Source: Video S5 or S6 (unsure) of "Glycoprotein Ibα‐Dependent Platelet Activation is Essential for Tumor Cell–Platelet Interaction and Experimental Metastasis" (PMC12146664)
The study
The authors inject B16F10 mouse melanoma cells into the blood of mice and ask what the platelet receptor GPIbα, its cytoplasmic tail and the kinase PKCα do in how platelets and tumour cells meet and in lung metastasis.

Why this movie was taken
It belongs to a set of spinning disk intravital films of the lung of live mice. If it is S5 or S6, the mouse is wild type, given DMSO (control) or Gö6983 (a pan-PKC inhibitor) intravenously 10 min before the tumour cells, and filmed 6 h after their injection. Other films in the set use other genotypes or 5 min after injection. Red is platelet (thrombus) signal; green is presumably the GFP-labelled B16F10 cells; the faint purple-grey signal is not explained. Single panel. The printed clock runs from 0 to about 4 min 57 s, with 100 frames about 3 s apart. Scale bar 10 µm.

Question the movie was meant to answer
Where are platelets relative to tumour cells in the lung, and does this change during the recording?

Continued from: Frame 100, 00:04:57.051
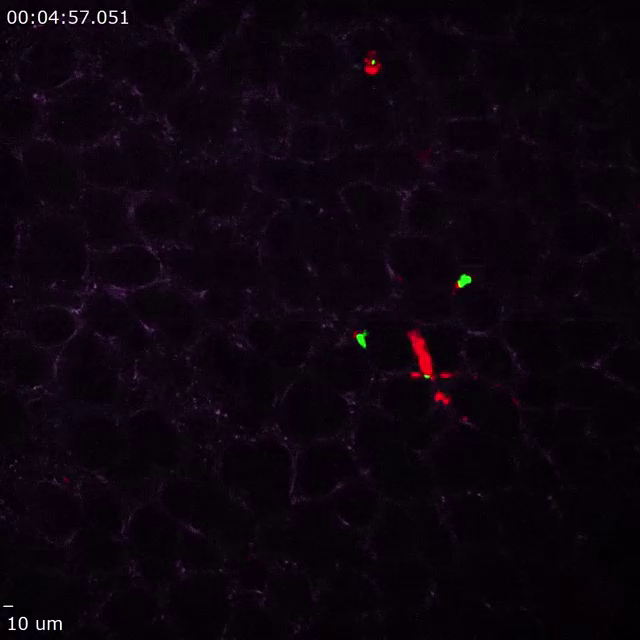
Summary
The lung's capillary mesh traps tumour cells arriving in venous blood; in other work, platelets bind such cells and can shield them or help retain them (GPIbα antibodies reduce this adhesion and lung metastasis, PMC6142402). Here the few B16F10 cells were already arrested at 0:00. Two, about 15 µm across, carried only small edge patches of platelets; a small tumour signal was largely wrapped by platelets, and a platelet rod about 50 µm long, probably a thrombus moulded by a vessel, had a tumour speck at one end.

This arrangement held to 4:57: no cell detached, and the rod neither grew nor shed pieces. The cell nearer the rod narrowed and refilled within seconds (by 0:27, at 4:12–4:18), and the platelet ring opened and closed; breathing through focus probably explains both. The other larger cell changed one way only: its long axis shortened from about 17.5 to 15.5 µm and the exposed part of its platelet patch roughly doubled. Meanwhile, on septa away from the tumour cells, compact platelet specks appeared and vanished while their walls stayed in view, held for some 20 seconds or longer (gone by 0:21; 1:06–1:30; 2:48–3:06; 3:06–3:45). One on the septum beyond the rod, from about 2:00, stayed. Platelets therefore still reached and briefly stuck in this tissue, while the large masses were settled, either no longer capturing platelets or shut off from flow.

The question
Platelets sit against every tumour signal in view, but unevenly: as edge patches on the two larger cells, around the small signal, and as a rod with a tumour speck at its end. Some platelet clumps and specks have no visible tumour signal. The association itself lasts throughout, as 0:00, 0:48, 2:24, 3:57 and 4:57 show. What changes is the more exposed patch on one larger cell, with a faint tail at 4:57, and the turnover of small specks elsewhere.

The movie answers the question partly. Location and persistence are clear to within a few micrometres. True contact, the identity of each speck as a single platelet and cover outside the focal plane are not. One film of uncertain treatment cannot show what PKC does.

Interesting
1. Platelets stop for tens of seconds in capillaries away from any visible tumour signal, while the rod stays constant. I am fairly confident that these are brief arrests, because walls beside several specks did not fade when they left. The endothelium may be weakly adhesive after tumour arrival, or this may be normal lung behaviour; films of uninjected mice with a plasma label would decide.

2. The larger cell farther from the rod shortens by about 2 µm as more of its platelet patch shows. Rounding, turning or slow focal drift could do this; the stable rod and neighbouring cell make a general drift less likely. I moderately favour a real change. Depth stacks would separate newly joined platelets from uncovered ones.

3. The tumour signals inside the platelet ring and at the rod's end are far smaller than the other cells. They could be platelet-held fragments, or tips of cells out of focus. Confidence in fragments is low; depth stacks with nuclear and membrane labels would decide. The side lobe on the cell nearer the rod (0:48, 3:57, 4:57) returns without net extension, so I moderately favour a fixed shape wedged into a branch; stacks over hours with an endothelial label would test protrusion.

